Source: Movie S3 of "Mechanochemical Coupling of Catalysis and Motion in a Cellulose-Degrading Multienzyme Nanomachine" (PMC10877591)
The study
The authors use high-speed atomic force microscopy (AFM) in liquid to watch single cellulosomes, large protein complexes that carry several cellulose-cutting enzymes on one scaffold, from the bacterium Clostridium thermocellum. They follow the position and shape of each complex and the state of the cellulose beneath it.

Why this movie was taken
It shows the variant ΔCel48S, from a gene knockout strain lacking the main exocellulase Cel48S (an enzyme that cuts from chain ends), on never-dried bacterial crystalline cellulose. There are no fluorescent markers: false colour is height, from dark blue (low) to white (high, 15 nm on the bar). Red outlines appear to mark tracked single complexes. The layout has areas labelled a to e; in the two frames checked, only one holds an image (a, later c). Scale bar 400 nm in both. The paper's AFM frames are 0.5 to 5 s apart. A clock is printed top right, but its units are not stated.

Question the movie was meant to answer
How do cellulosomes without Cel48S behave on the cellulose surface over time, and what happens to the fibre?

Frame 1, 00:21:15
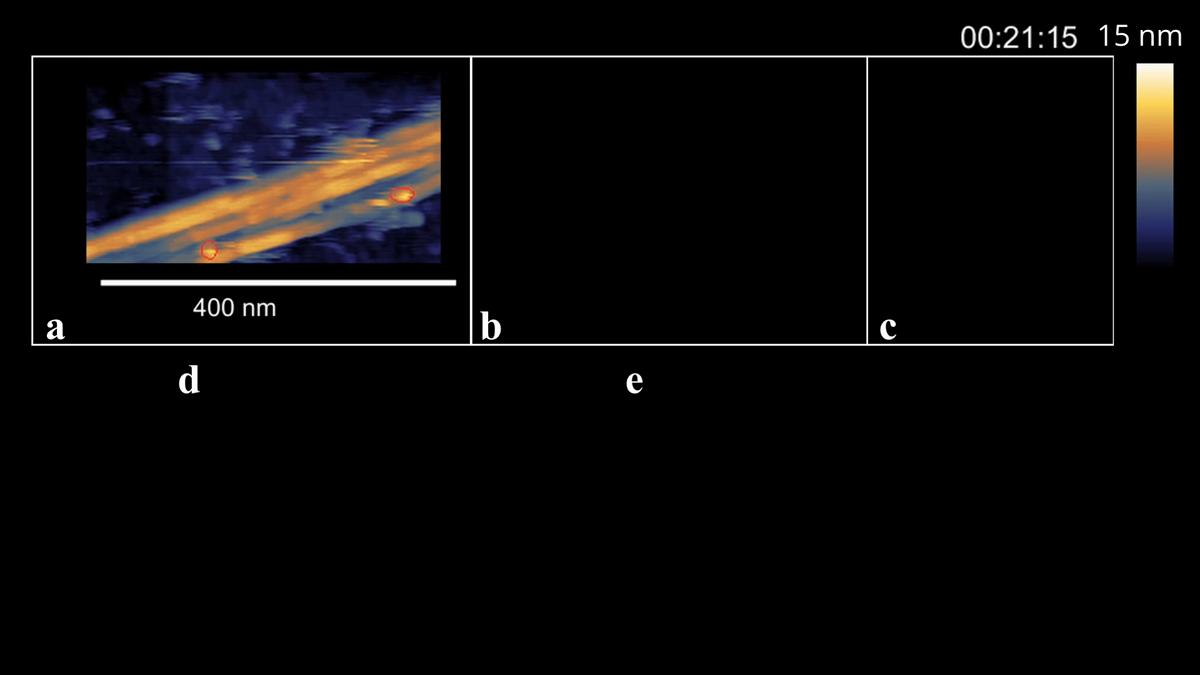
The system is a bundle of bacterial cellulose being worked on by cellulosomes. Each cellulosome is a flexible scaffoldin protein carrying several cellulases, with a carbohydrate-binding module that anchors it to the substrate. From other work, Cel48S is the most abundant exocellulase in the *C. thermocellum* complex: it runs along a chain, releasing mainly cellobiose, while endoglucanases such as Cel8A open new ends and other exocellulases, such as Cel9K, also contribute. Removing Cel48S therefore tests whether the remaining enzymes can still thin the fibre, and whether the complexes stay put, move or change shape.

At this moment the cellulose is still a substantial bundle, with several roughly parallel, continuous strands. Two tracked complexes, about 20–30 nm across, sit on the thinner strand flanking the main bundle, so binding does not require Cel48S. That strand has uneven height, with a raised stretch and lower ones beside it; this could be earlier digestion, native packing or bound protein, and one frame cannot decide. Streaks along the opposite flank of the bundle suggest loosely held material moving during the scan, perhaps protein or a free fibril, or tip instability. The low globules on the support are probably adsorbed protein. Movement and degradation cannot be judged yet.

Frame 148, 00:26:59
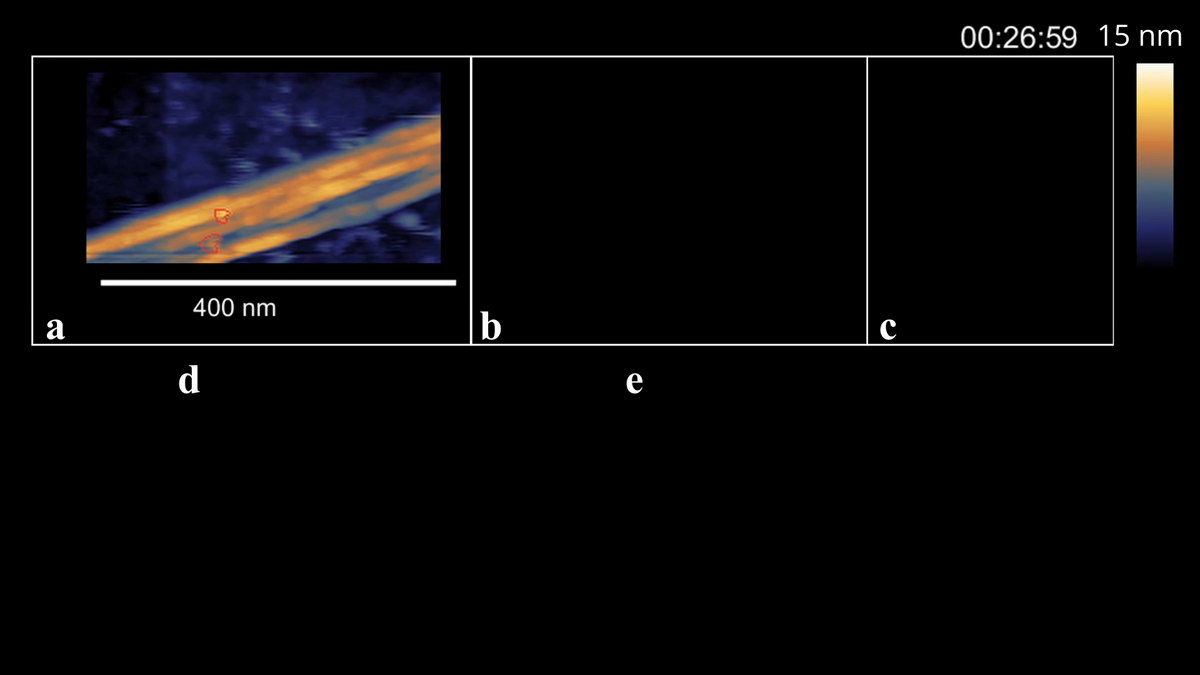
The Δ*Cel48S* cellulosomes split into one that stays and others that seem to visit briefly, while the cellulose shows no clear loss. The complex beside the raised stretch of the flanking strand is outlined at every time sampled and stays within about its own diameter. Its outline shifts from compact to elongated and ragged, perhaps because the flexible scaffoldin rearranges while its binding module stays anchored, although tip noise could also alter it.

The complex farther along that strand is no longer tracked by 22:27, leaving continuous cellulose. Later outlines appear at scattered sites on the strand and main bundle, then vanish. Probably these are separate binding and release events rather than one complex travelling, though this sampling cannot prove it.

The raised stretch persists unchanged, so mobile protein is now an unlikely explanation for it. The strands keep their height and continuity, so binding without Cel48S produces no resolvable thinning here; slow or subsurface cutting remains possible.

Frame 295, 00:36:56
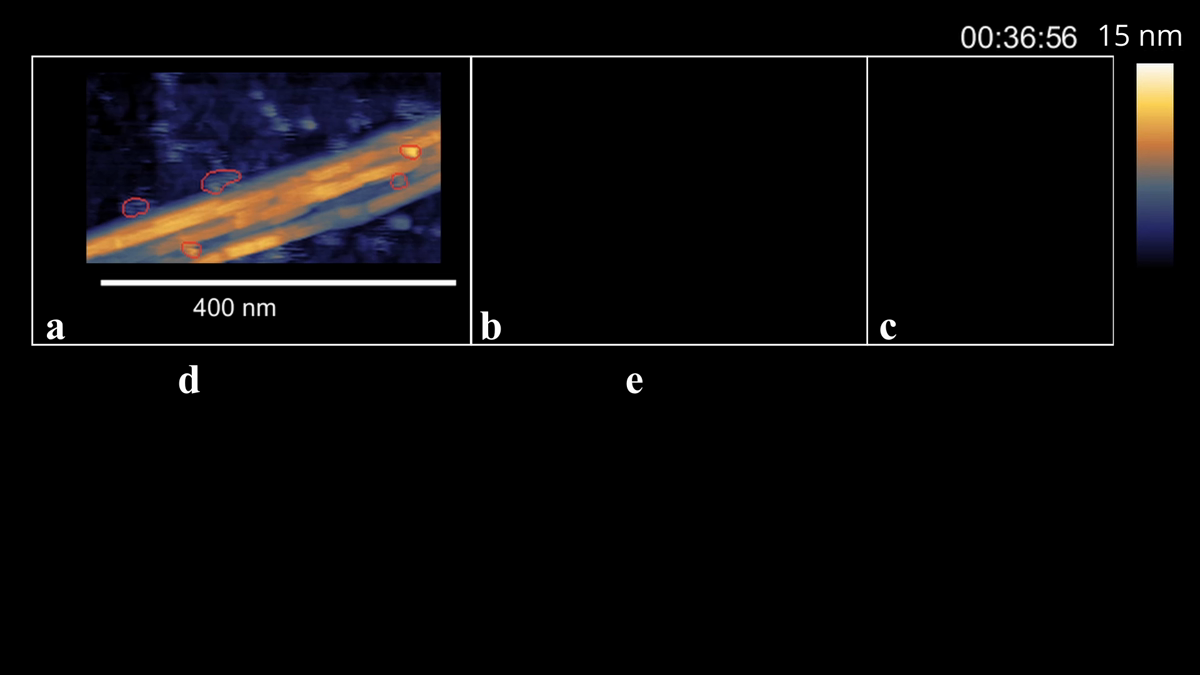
The ΔCel48S cellulosomes still divide into one long-stay complex and a changing set of visitors, while the cellulose stays intact. The complex beside the raised stretch keeps that neighbourhood but not exactly one site. Relative to the raised stretch it ends up roughly 15-20 nm farther away along the strand, and most of that comes in a shift of about 11 nm between 31:45 and 33:00, as its outline changes from round to notched. Drift of the cellulose explains only part of it. A single shift with reshaping fits an anchored complex re-seating itself better than continuous, processive travel.

The main-bundle complex stays through 27:58 and is gone by 28:51. A tall, streaked complex on the bundle at 34:52 is absent there at 36:56, when two others are tracked farther along. Outlines along the streaky flank at 28:51 recur nearby at 36:56, making mobile, loosely held protein a likelier source of those streaks, whether by rebinding or intermittent detection.

Strand height and continuity persist, even beneath the resident. Probably the remaining enzymes cannot efficiently peel crystalline chains, though poor chain access or losses too small to resolve could look the same.

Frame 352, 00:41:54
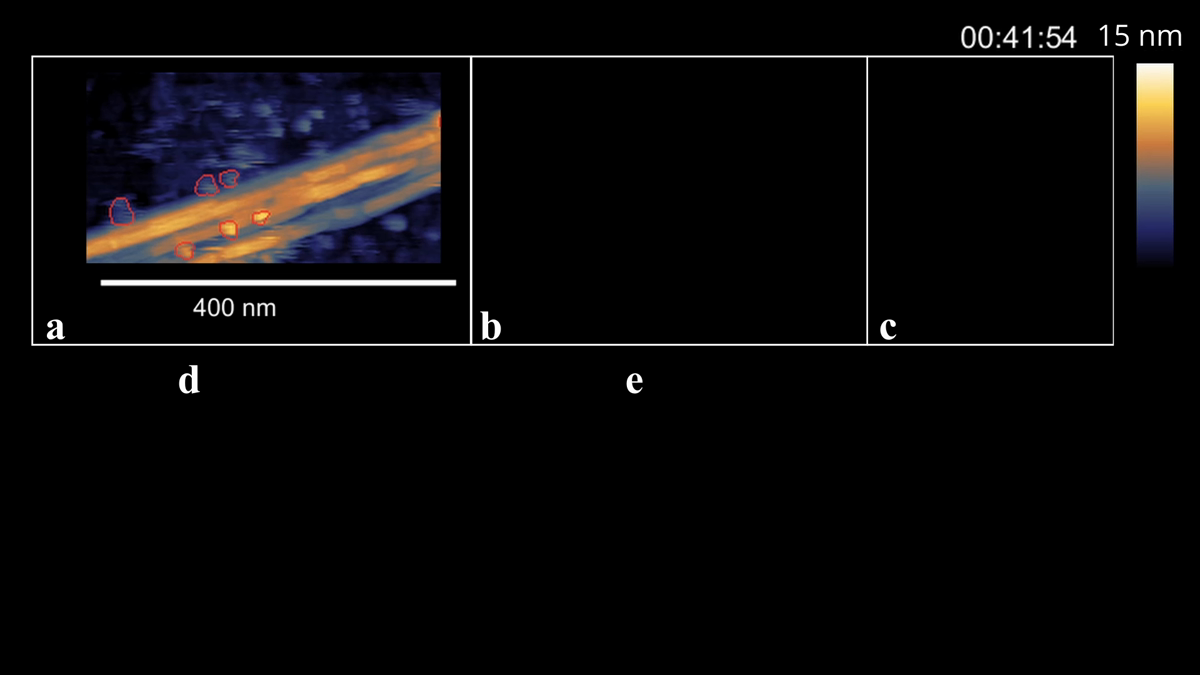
The ΔCel48S cellulosomes are now gathering and staying on the side of the main bundle that faces the flanking strand, so my split into one resident and brief visitors was too simple. Two complexes are outlined there at 37:46. One is gone by 38:23, while the other, after a shift of about 10 nm, holds nearly still through 41:54. Another settles beside it by 40:15 and also stays put. The long-term resident remains too.

Farther along the bundle, a tall complex does move. It stands as a clear bump and backs along the strand by about 25 nm between 36:43 and 38:48, is missing at 39:00 and 39:13, is back at that place from 39:25 to 39:50, lies about 20 nm farther on at 40:02, and is gone by 40:15. The cellulose drifts only a few nanometres meanwhile, so short slides with pauses are plausible, although the gap also allows release and rebinding. Its neighbour on the strand shifts about 17 nm the same way at 39:00, then leaves by 39:25.

Probably the groove between strands offers more binding contacts or accessible chains. Stationary complexes could be cutting locally or bound unproductively. The cellulose beneath them stays continuous and loses no clear height, which favours little net digestion; fresh raggedness beside the resident at 41:54 is too brief to call damage.

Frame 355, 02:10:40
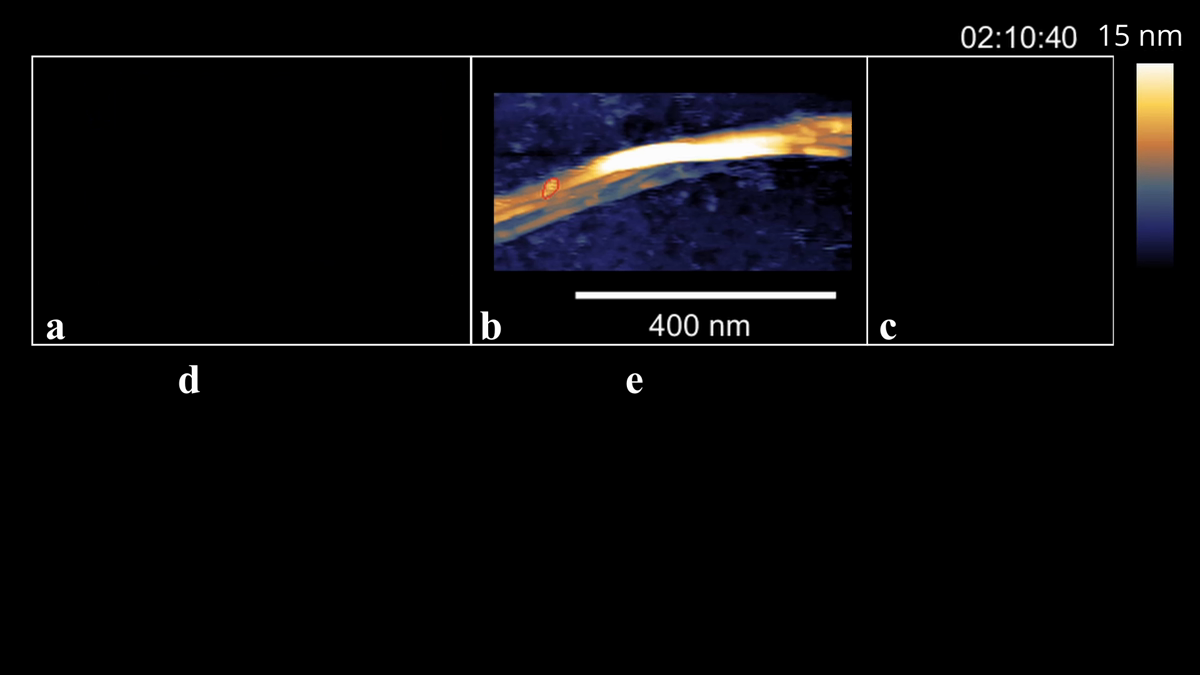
A ΔCel48S cellulosome is bound to a cellulose bundle that remains continuous across the view, but this is a separate recording (panel b) with a wider field and a differently shaped bundle. The complexes followed earlier therefore cannot be traced into it, and having only one outlined here does not show that the others released.

The tracked complex is again about 25-30 nm across. It sits on a lower part of the bundle, where separate strands are resolved, just short of a stretch roughly 280 nm long that rises beyond the 15 nm scale. Both ends of that stretch grade into distinguishable strands, so it is probably where fibrils stack or the ribbon twists, as bacterial cellulose ribbons are known to do. The lower parts could instead have been digested, but without an earlier view of this bundle that is untestable. Thinning within the tall stretch would also be hidden while it stays above the scale limit. My earlier finding of no visible loss applies only to the first recording.

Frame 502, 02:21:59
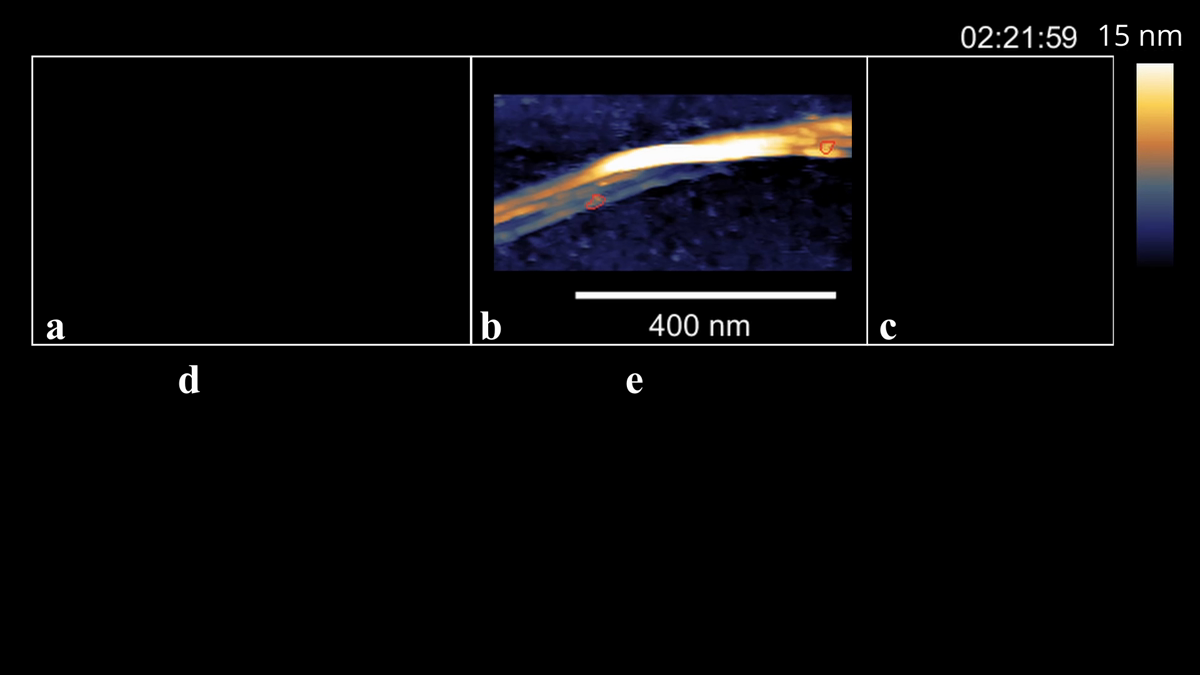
The ΔCel48S cellulosomes first exchange on the lower strands and leave them nearly empty before one settles. The first complex holds its site for about three and a half minutes, to 14:08, while several visitors come and go nearby. None is outlined on the lower strands from 14:30 until 17:56. At 18:28 one appears on the outer strand and stays put through 21:59.

On the tall stretch, a complex tracked from 13:58 to 14:19 and another seen once at 16:20 are separated by views with neither, so they are probably separate landings. One that appears at 17:13 moves about 30 nm along the bundle by 17:56, its outline stretching over both places on the way, while the cellulose landmarks hold within about 3 nm. It then stays within about 10-15 nm until 20:34 and is gone by 20:45. This fits a short slide or re-seating followed by a stall, not a long run. The last outline, 80 nm farther on, is more likely another complex.

The lower strands lose about half a nanometre by 15:16 and then level off. So early and brief a fall fits loss of weakly bound protein, whose loose material beside the tall stretch also largely disappears, or a change in scanning, better than continuing digestion. The bundle stays continuous.

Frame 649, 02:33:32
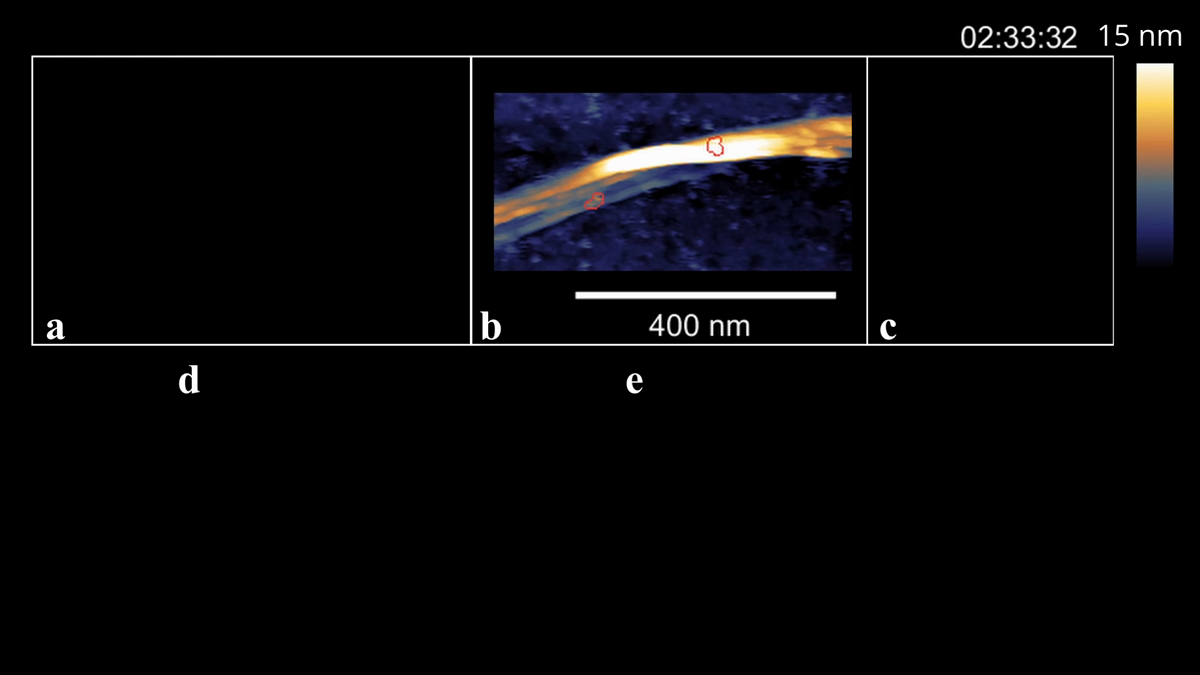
One ΔCel48S cellulosome is now a firm resident on the outer strand, while its neighbours keep exchanging, the same mix of stays and visits as in the first recording. The resident, in place since 18:28, keeps its site within a few nanometres, with only its outline reshaping. From 30:41 to 31:45 a second raised body sits about 25 nm away, its outline touching the resident's, and it is gone by 32:17. This is probably a brief visitor docking beside it, or a lobe of the same flexible complex. Others on the lower strands, including two at 27:40, are absent by 29:48.

On the tall stretch, no complex is outlined at 23:35 or 25:22. One is tracked from 27:19, stays mostly within 10-15 nm until 29:27, then lies about 25 nm farther back, opposite to the earlier advance, until 29:59. Such a stall and single step could be re-seating on the cellulose or replacement by another complex. After three minutes without one there, another appears at 33:21 about 50 nm farther back again, probably a new arrival. Neither direction is sustained, which weakens any case for processive sliding.

The cellulose beneath the resident stays continuous, and the outer strands show no progressive lowering. A quarter of an hour of occupancy without resolvable thinning probably reflects anchoring with little net cutting, though losses below resolution remain possible.

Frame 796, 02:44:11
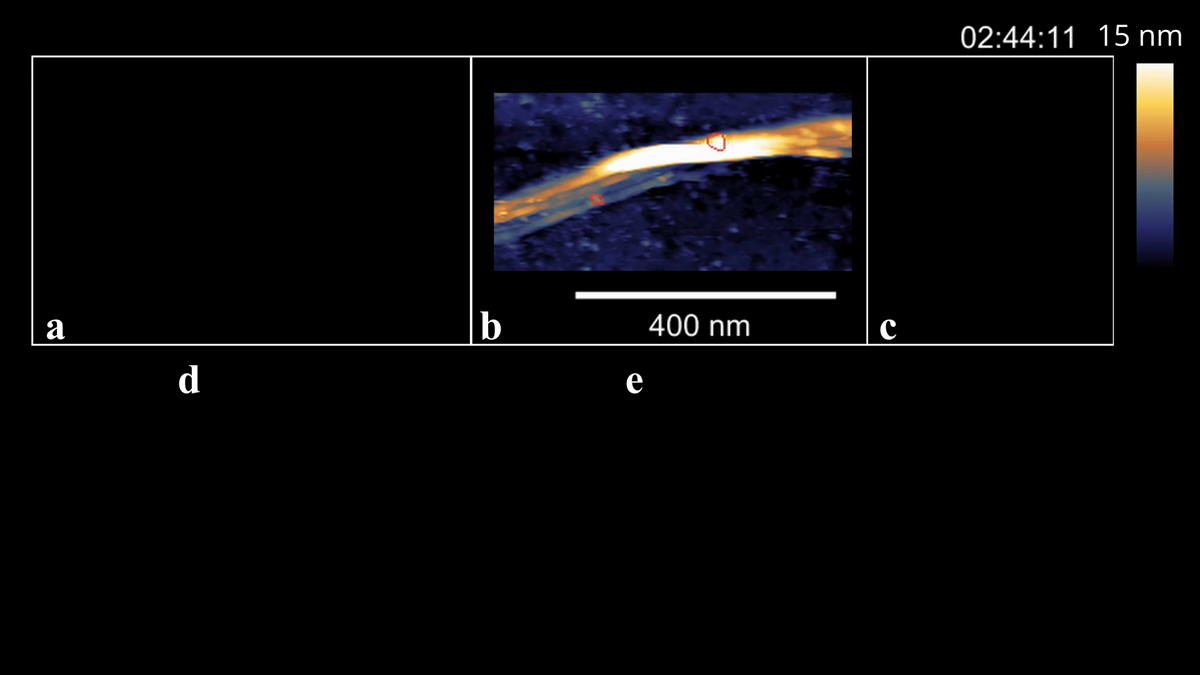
The outer-strand ΔCel48S cellulosome remains anchored while a second, shifting complex joins it on the lower strands. The resident keeps its site within about 5 nm, extending its stay to more than 25 minutes. A visitor occupies the strand nearer the bundle from 37:15 to 38:19, and several more arrive around 40 minutes and leave.

The main newcomer is tracked from 39:02 to 43:28 on the strand beside the tall stretch. It backs along the strand by about 40 nm by 40:27, lingers there until after 42:03, and is then found near its starting place, while the cellulose and the resident stay still. At about 42:30 both places are outlined at once, so the return may be a second complex taking over; the backward shift could be sliding or re-seating. A small bump remains near the starting place at 44:11 although it is no longer outlined.

On the tall stretch, the 33:32 complex stays until 34:36. Another, 85 nm away, is tracked from 39:34 to about 41:00, and from 42:45 one is again at the 33:32 site within about 10-15 nm. Repeated use of favoured sites, or intermittent detection, explains this better than sliding.

The strands stay continuous and keep their height within about 0.1 nm, including around the resident, so prolonged binding is still not producing resolvable digestion. Tight anchoring without efficient chain-end cutting probably explains this.

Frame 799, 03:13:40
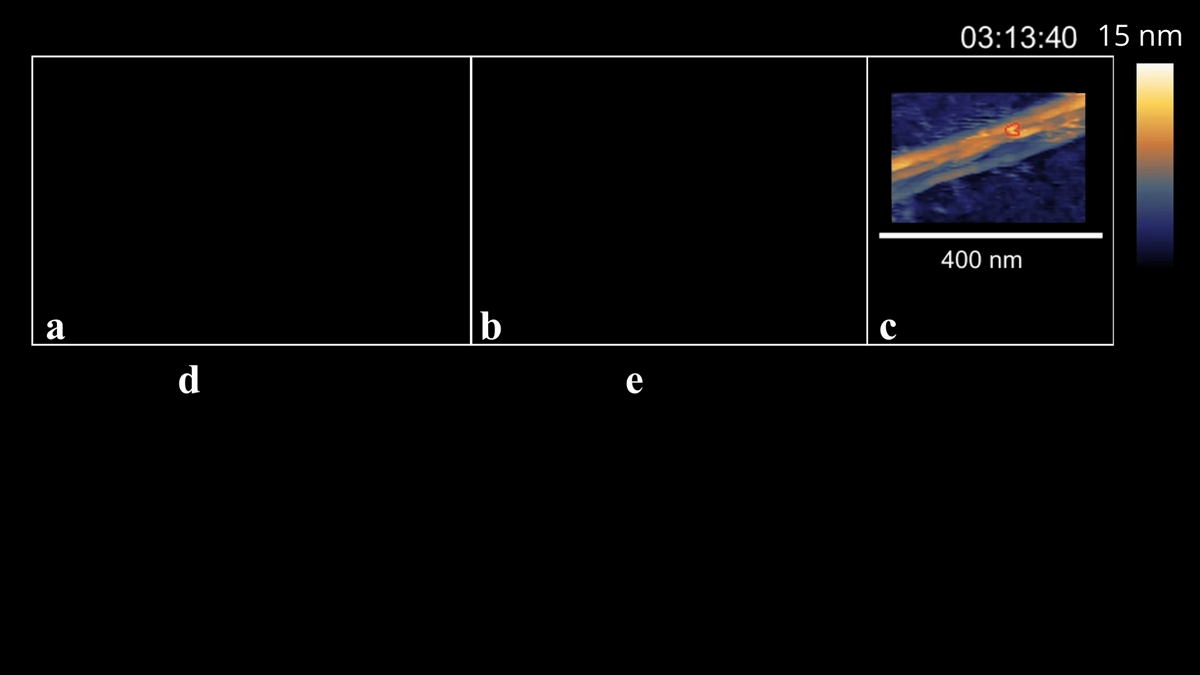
A ΔCel48S cellulosome is bound where the higher strand of a still-continuous cellulose bundle meets its lower companion strands. This is a third recording, with a smaller field and no stretch exceeding the height scale. The bundle could be a lower part of the previous one or a different one, so the outer-strand resident's fate is unknown and the absence of the tall stretch is not evidence of digestion.

The complex is about 25 nm across, with a notched, open outline. Probably its flexible scaffoldin spreads enzyme modules into lobes around the anchoring module, though thresholding against uneven cellulose could produce the same shape. Its position recalls the strand-side sites favoured in the first recording, but one complex cannot establish a preference.

Both levels of strand run unbroken across the view late on the clock, which fits weak net digestion without Cel48S. The lower strands could be thinned or natively thin; with nearly all the cellulose within the height scale, later thinning should now be easier to detect.

